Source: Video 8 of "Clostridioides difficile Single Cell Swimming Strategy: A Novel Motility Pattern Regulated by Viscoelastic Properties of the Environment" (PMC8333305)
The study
The authors film live C. difficile, an anaerobic gut bacterium, by video microscopy on sealed slides at room temperature, track single cells with software, and test how the physical properties of the medium affect their behaviour.

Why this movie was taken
It extends observations on the laboratory strain 630Δerm to other strains. The caption lists DSM 100002 (clade 1), R20291 (clade 2), DSM 102978 (clade 3), DSM 28670 (clade 4) and DSM 100005 (clade 4), all in BHIS medium with 2% (w/v) polyvinylpyrrolidone (PVP), a long-chain polymer that raises matrix elasticity. Phase contrast, 10x objective, no fluorescent marker; grey-scale is inverted, so bacteria look bright on a dark field. Recorded at 30 frames per second. The strains appear to be shown one after another, with a name label at top left at least at the start. The clock at top right (no unit printed, probably seconds) reads 0.033 first and 10.400 last, and probably restarts for each strain. Scale bar 20 µm.

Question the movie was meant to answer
How do cells of different C. difficile strains behave in medium containing PVP, and do the strains differ?

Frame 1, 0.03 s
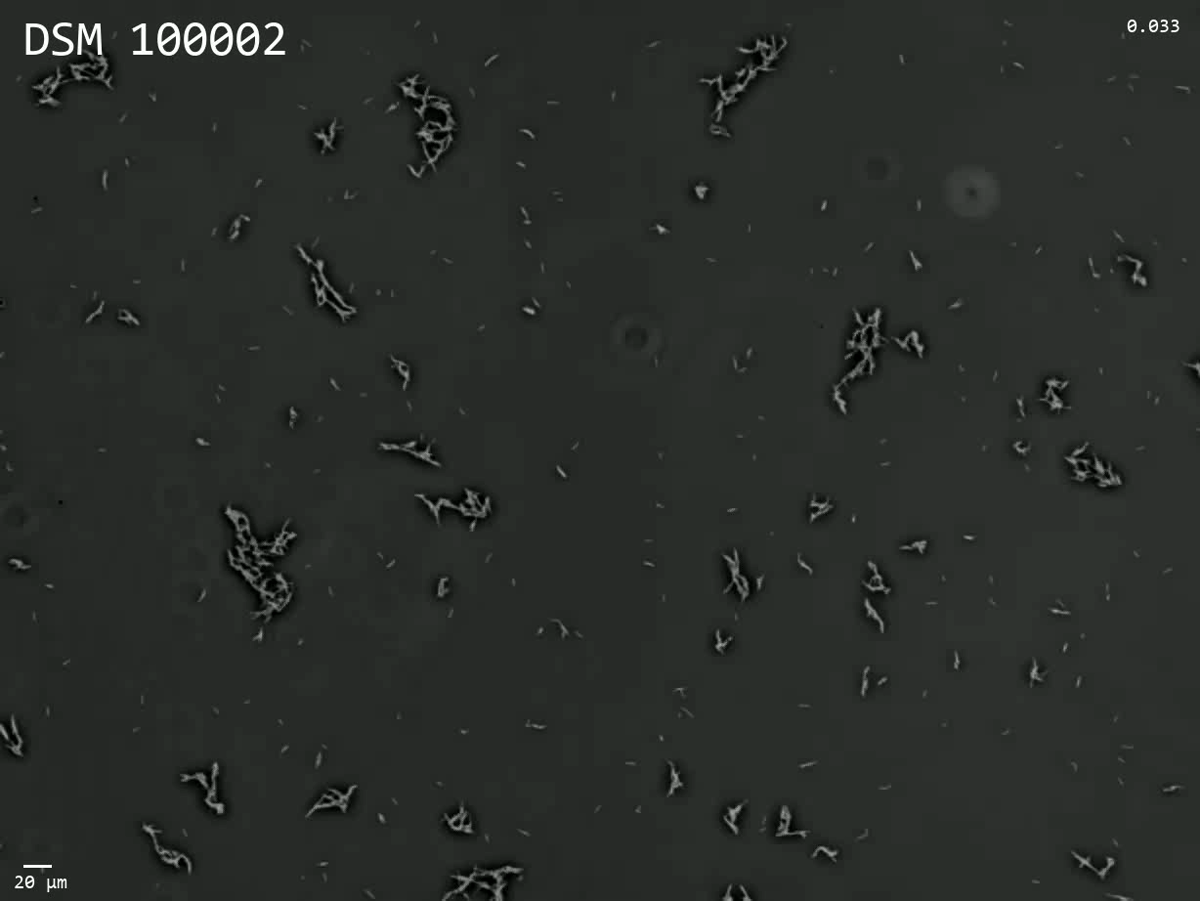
*Clostridioides difficile* is a rod-shaped anaerobe that swims, in flagellated strains, with peritrichous flagella: helical filaments all around the cell, each turned by an ion-driven rotary motor in the envelope. In other peritrichous bacteria the filaments bundle and push the rod along its long axis. In the gut these cells must cross mucus, an elastic polymer gel. PVP probably stands in for that property here; in related work on this species, long runs appeared only when PVP or mucin raised the elasticity of the medium (PMC10098170). The movie asks whether the response to such a matrix is shared across clades or peculiar to 630Δerm, starting with the clade 1 strain DSM 100002.

At this moment the population is split between two states. Many cells are single rods, roughly 5–8 µm long, or short pairs that may be recent divisions; they point in all directions, so no flow or shared alignment is evident. Others are joined in open, branching networks, the largest about 80 µm long. Surface adhesion, possibly through pili or matrix, could hold these together, as could polymer-driven depletion attraction, though depletion tends to pack rods side by side.

One frame cannot show who swims. The free rods are the likeliest swimmers, while cells in clusters are probably restrained by their neighbours.

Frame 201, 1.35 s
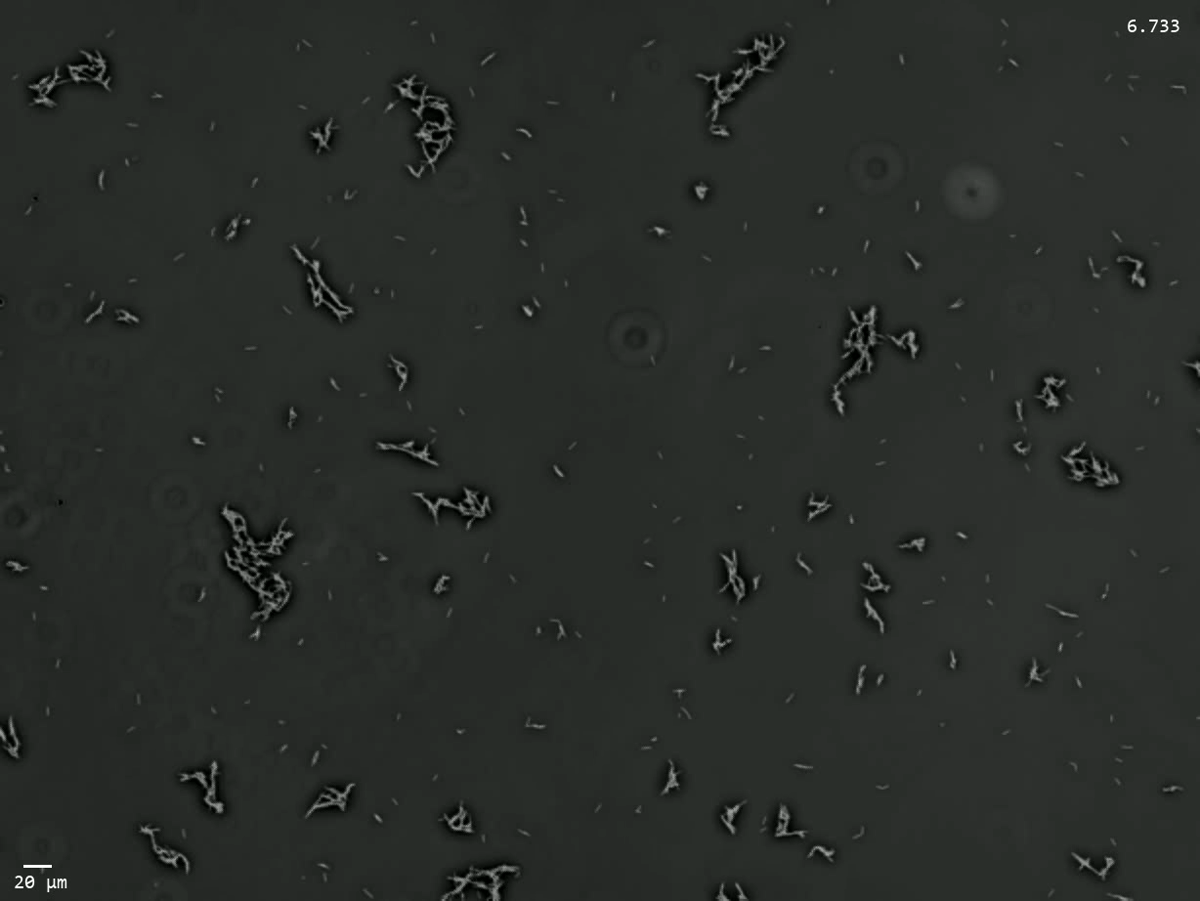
A small minority of DSM 100002 cells are swimming, while most stay put over the 6.7 s counted by the movie's own clock. About one in twelve of the separate rods (18 of 212 followed) moves along its own long axis at roughly 6–7 µm/s, then backs up along nearly the same line. Each run lasts about 1.5 s, so the path is about four times the net gain, and these cells shuttle inside a patch of 10–20 µm. Motion along the axis, with repeated reversal and little turning, is what flagellar thrust with motor switching would give; thermal jostling would push a rod about in all directions. One rod, after turning back within the first 2 s, escapes this pattern and is about 36 µm from its start by the end.

The other free rods jiggle slightly or share a slow drift of about 1 µm with the loose clusters. Their motors may be idle or absent, or the cells may be stuck to the glass.

The branched clusters keep their internal arrangement, with no clear joining or shedding of cells. Their contacts therefore resist thermal agitation, but what holds them together remains unresolved.

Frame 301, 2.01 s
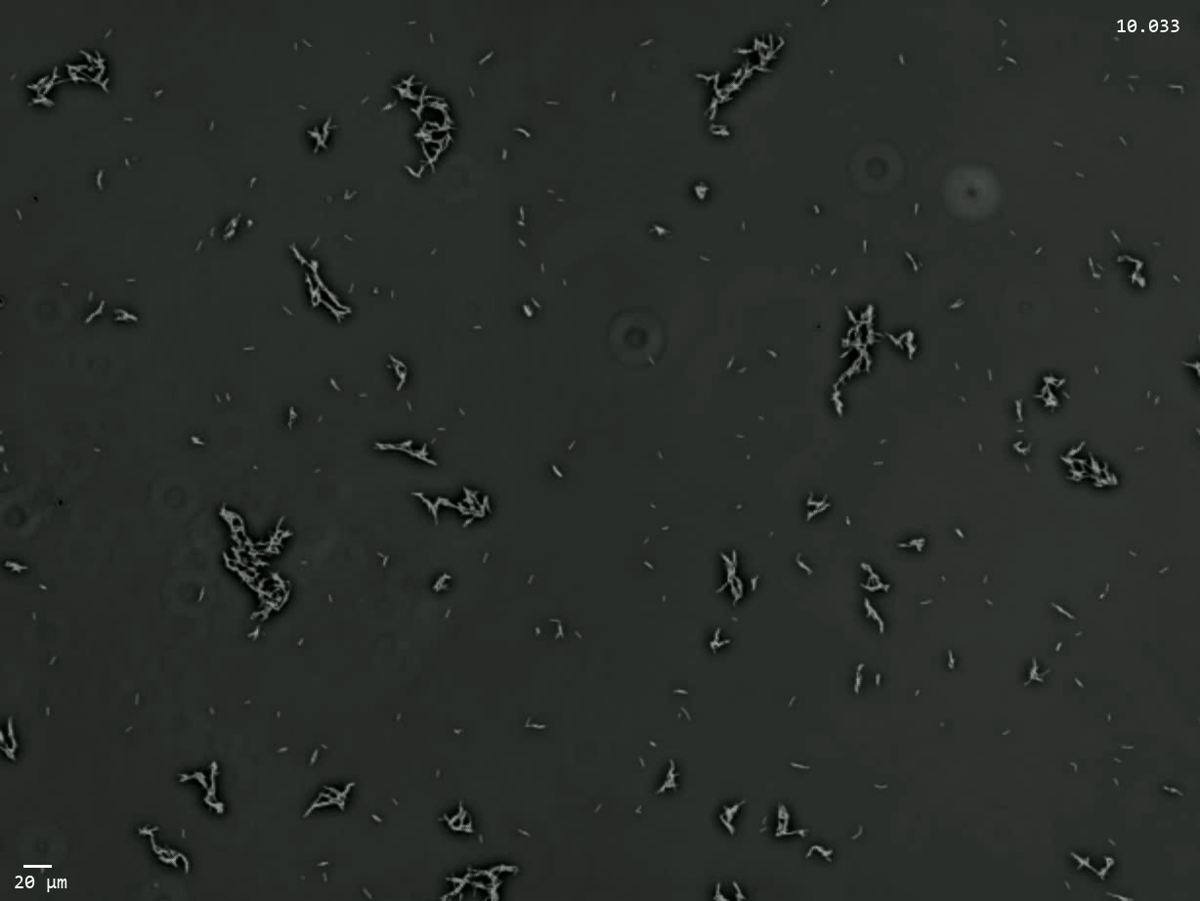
DSM 100002 keeps the same division of labour through 10 s of its clock: most free rods stay within a micrometre or so of their place, and the same small minority, about 8%, keeps swimming. Most of these shuttle forward and back along their axis every 1–2 s, so they gain little ground. The one long-distance swimmer now runs steadily past a cluster for more than 30 µm in about 3 s, some 11 µm/s, showing that the medium does not by itself prevent fast, straight swimming. What limits the others is how often they reverse, and what keeps the majority still is either attachment or motors that are off.

Some non-swimming rods tilt by tens of degrees, including one of a close pair that now lies more nearly side by side with its neighbour. Thermal rotation of a rod this size could do that in about 3 s, without any flagellar thrust.

The branched clusters still keep their shape, shedding and recruiting no obvious cells. Their bonds therefore hold for at least 10 s, and any motors inside them produce no visible writhing.

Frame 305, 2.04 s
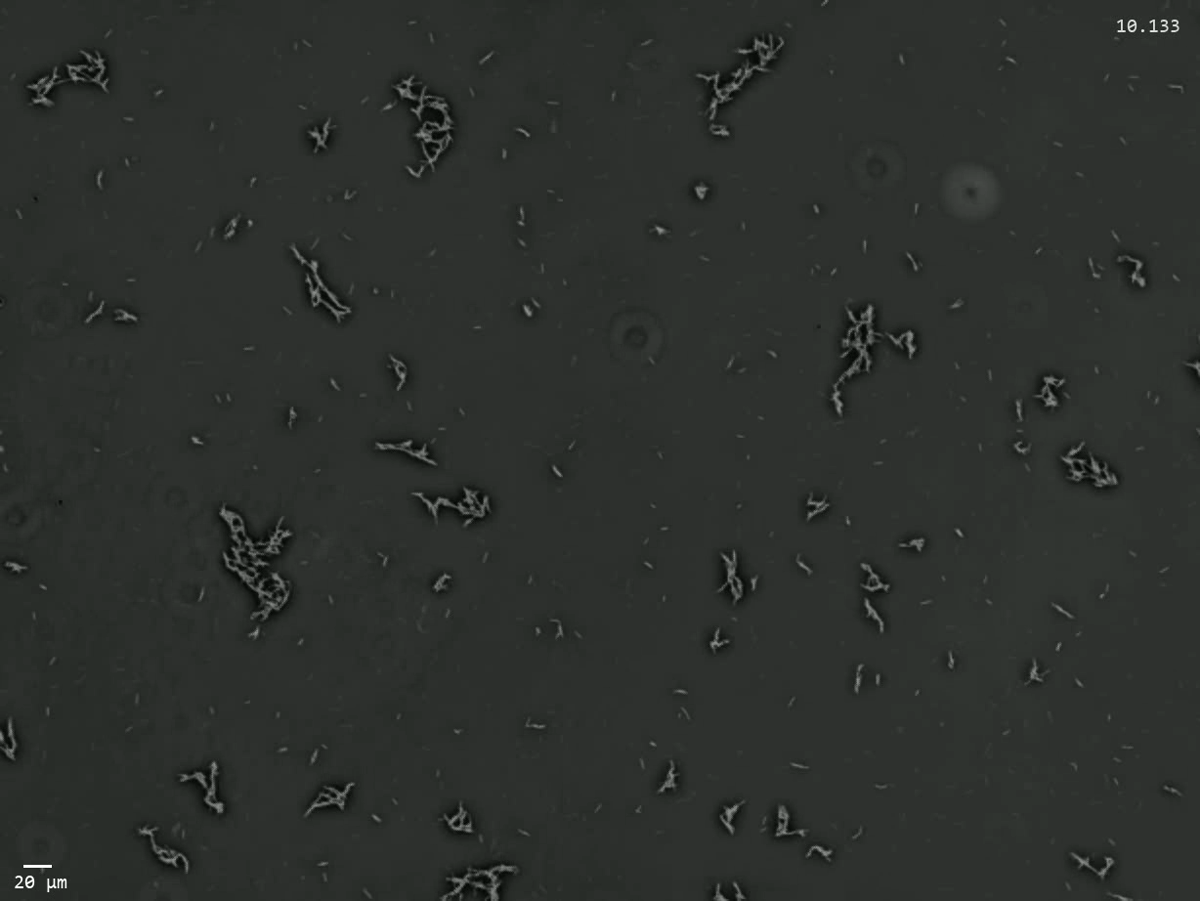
DSM 100002 does not visibly change over this 0.1 s of its own clock: the free rods keep their positions and angles, and the branched clusters keep their contacts. That says nothing against swimming, because even a cell moving at 10–20 µm/s would advance only 1–2 µm here, a fraction of its body length. The better evidence is the preceding 10 s, in which a few rods shuttled along their axes and the rest made little progress. What this interval does show is that no rod makes a fast dart or flip of several micrometres.

Very faint extra rods now lie between the established cells. Their sudden, scattered appearance, while neighbouring cells stay put, fits a dissolve into the next strain's recording better than cells swimming up into focus, so I would not count them as recruits to this population or as evidence of motility.

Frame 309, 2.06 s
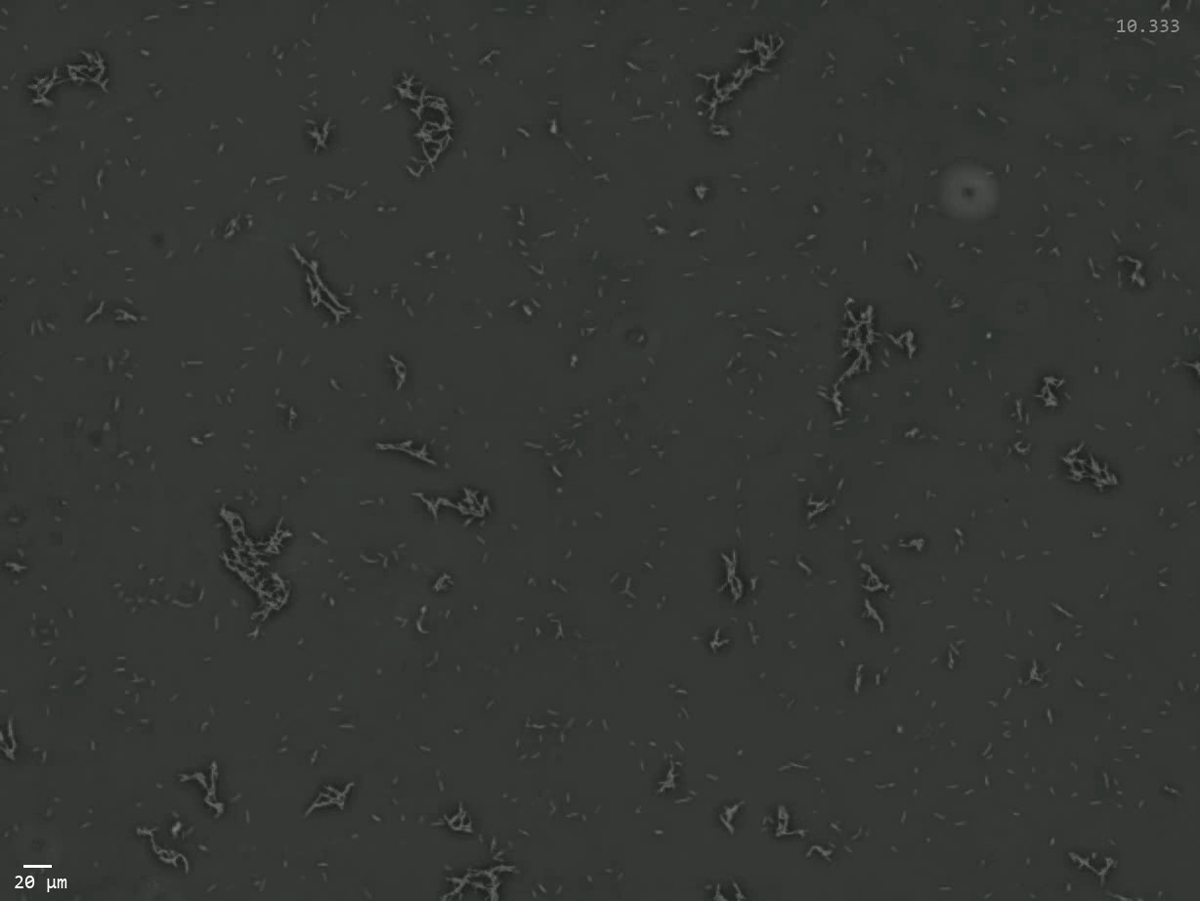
DSM 100002 shows no new behaviour in this 0.2 s of its clock: its branched clusters fade in place with their contacts intact. The many rods now filling the gaps strengthen the dissolve reading, because they emerge across the whole field at once while the older cells dim. They most likely belong to the next strain, R20291 (clade 2) if the caption order holds.

This incoming population looks organised differently. Most of its cells are separate rods or short pairs, scattered in all directions, and I see no large branched network that was not already part of DSM 100002. If both strains share the same 2% PVP, the polymer alone cannot explain the clusters. Yet in the paper's companion recording of DSM 100002 without PVP (Supplementary Movie 1), its cells also lie separately, with no networks. So the clusters probably need both the polymer, perhaps through depletion attraction, and something about this strain's surface or culture. Being separate does not show that these rods swim; overlapping exposures make their tracks unreadable here.

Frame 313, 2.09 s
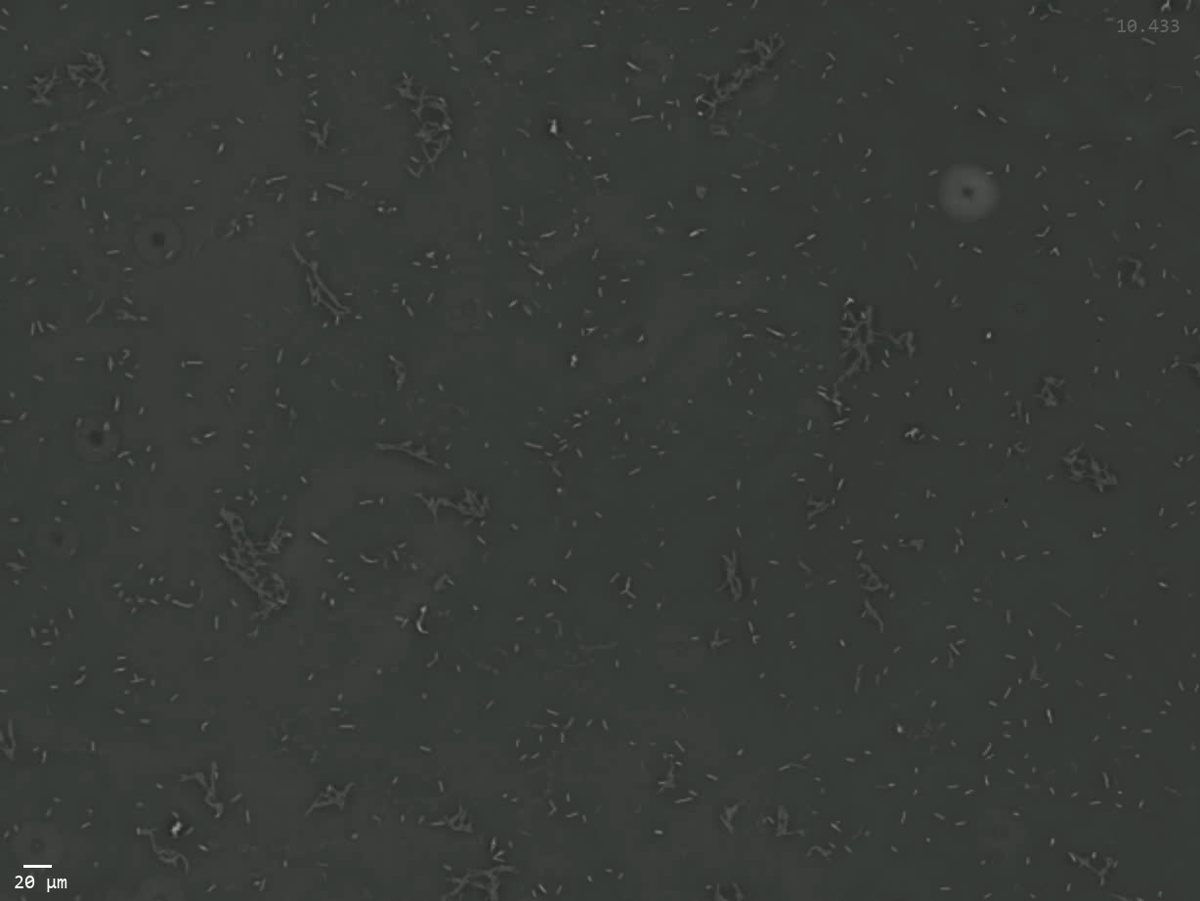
The incoming strain, probably R20291, is a population of dispersed cells: several hundred rods lie singly or as pairs in all directions, with only a few compact clumps of a handful of cells. Few cells appear to be held to a neighbour, though no division or collision is seen here that would show how they came apart. The DSM 100002 networks, now dim, add nothing new about that strain.

One possible explanation for the contrast is the second messenger cyclic di-GMP. In other *C. difficile* work, high levels repress flagellar genes and promote type IV pili and aggregation (PMC6200980). A high level would fit DSM 100002 being clustered and mostly still, and a lower one would fit dispersed cells. This remains a guess, since lost flagellar genes, culture age or a polymer effect on one strain's surface could give the same picture.

The clearest new rods hold their positions over about 0.1 s, too short to exclude swimming at up to roughly 10 µm/s. Motility here is still untested.

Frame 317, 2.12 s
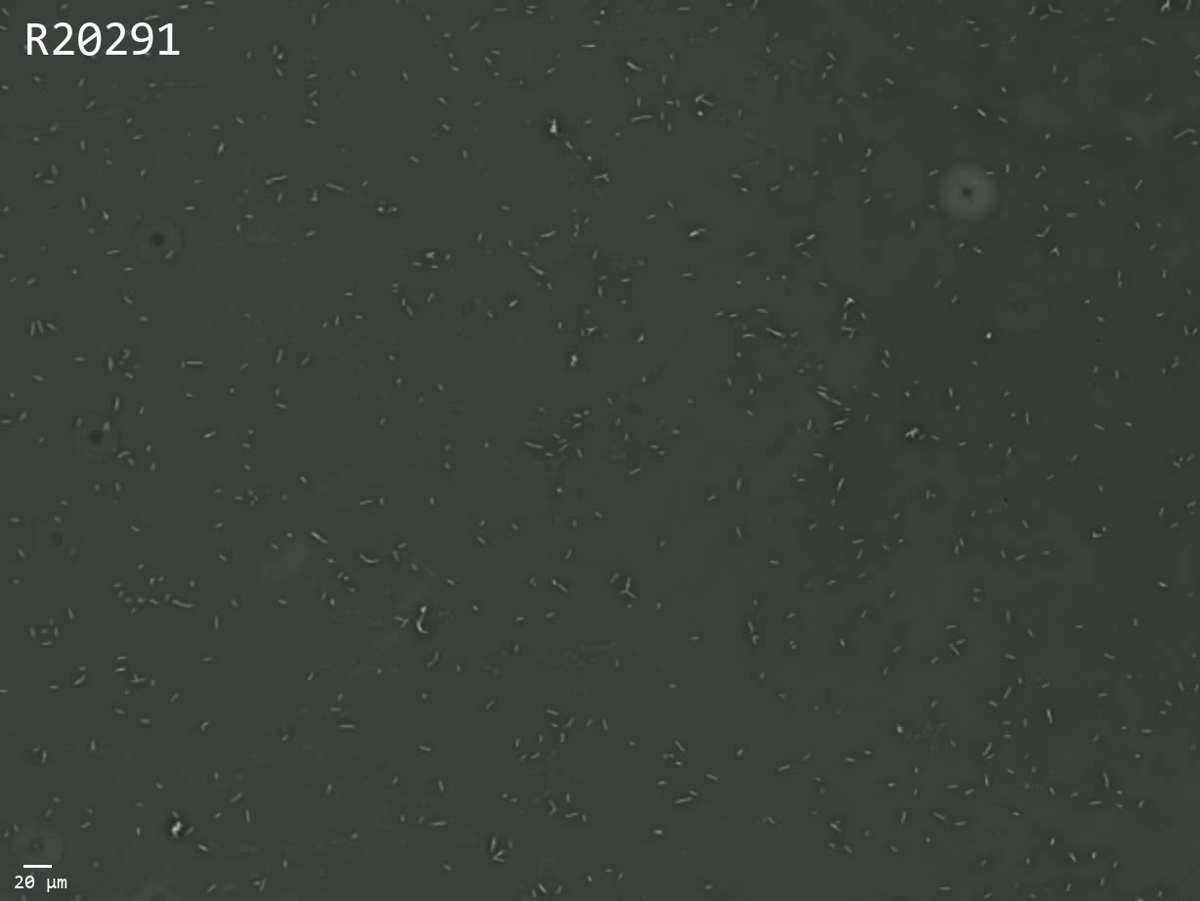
The strain is now confirmed as R20291 (clade 2), and its cells lie mostly as separate rods, with a few small clumps and end-to-end pairs. The DSM 100002 networks vanish because its recording has ended; they did not disperse. With that overlap gone, no large branched aggregate remains. Typical rods are about as long as those of DSM 100002 or slightly shorter, so the contrast probably lies in cell-to-cell adhesion more than in cell size.

Most R20291 rods and the small clumps keep their positions, but a fraction of a second cannot separate idle cells from slow swimmers. In other work, R20291 switches flagella on and off by inverting a DNA element upstream of its flagellar genes (PMC5386303), so this population could mix motile and non-motile cells. Following individual rods over seconds would test that.

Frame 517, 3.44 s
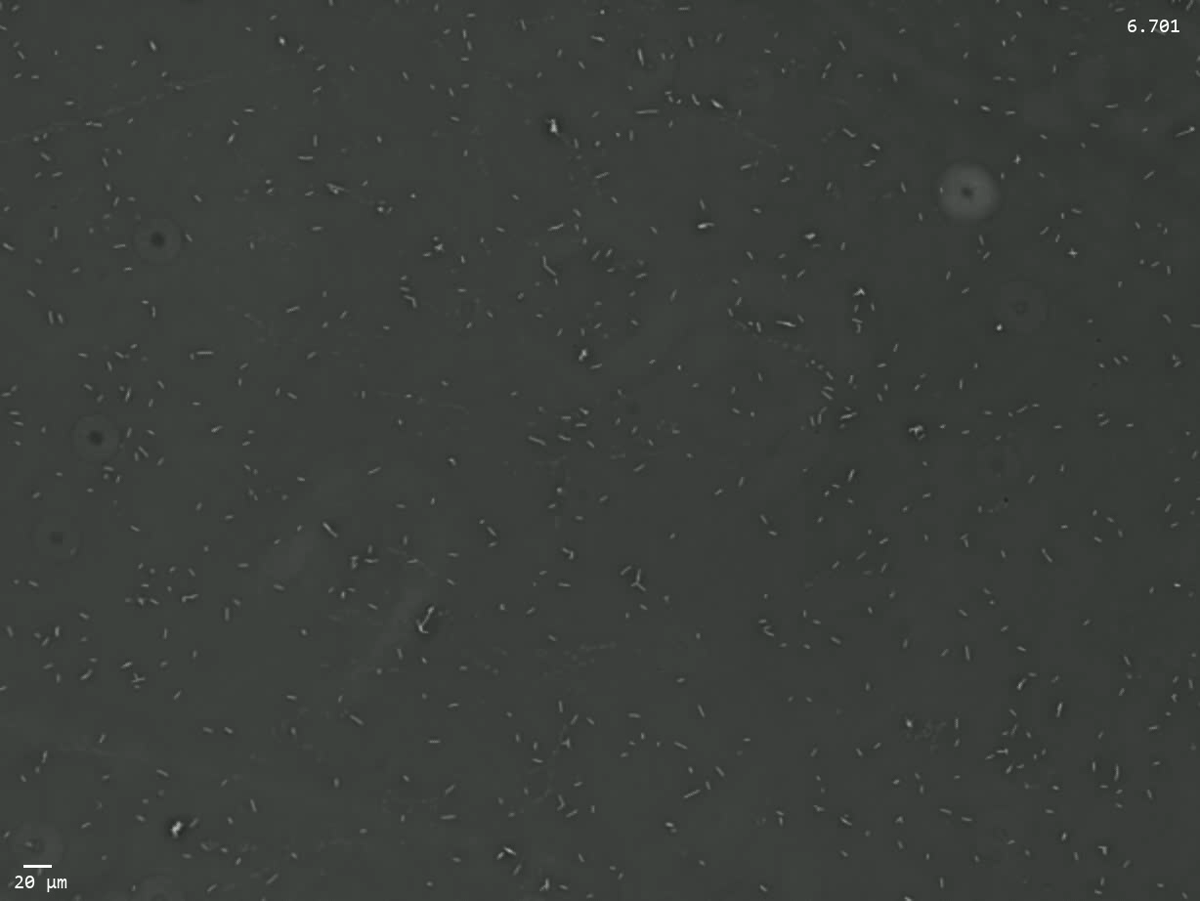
R20291 is an actively swimming population: about half of its single rods and short pairs (272 of 567 followed over 6.4 s) move under their own power at around 9 µm/s along their long axis. Nearly all of them reverse, typically after 1–2 s, often with a noticeable change of heading, so their tracks are zigzags. A swimmer's path is commonly two to three times the distance it ends up from its start, which is why positions a second apart make it look like a shuffling drifter. Still, about a hundred cells end more than 20 µm away, and a few run 80–95 µm.

The rest carry the background. Many rods and small clumps creep together in one direction by about 5 µm, which is slow flow of the medium, and around one cell in seven stays fixed, probably stuck to the glass. The swimmers' paths go in many directions and far exceed that creep, so flow does not explain them. Flagellar thrust with frequent motor reversal is the likely cause.

A mixture of swimmers and drifters would fit flagellar phase variation, although idle motors could look the same. Some rods also stay in contact with a neighbour for several seconds, so these dispersed cells can still adhere.

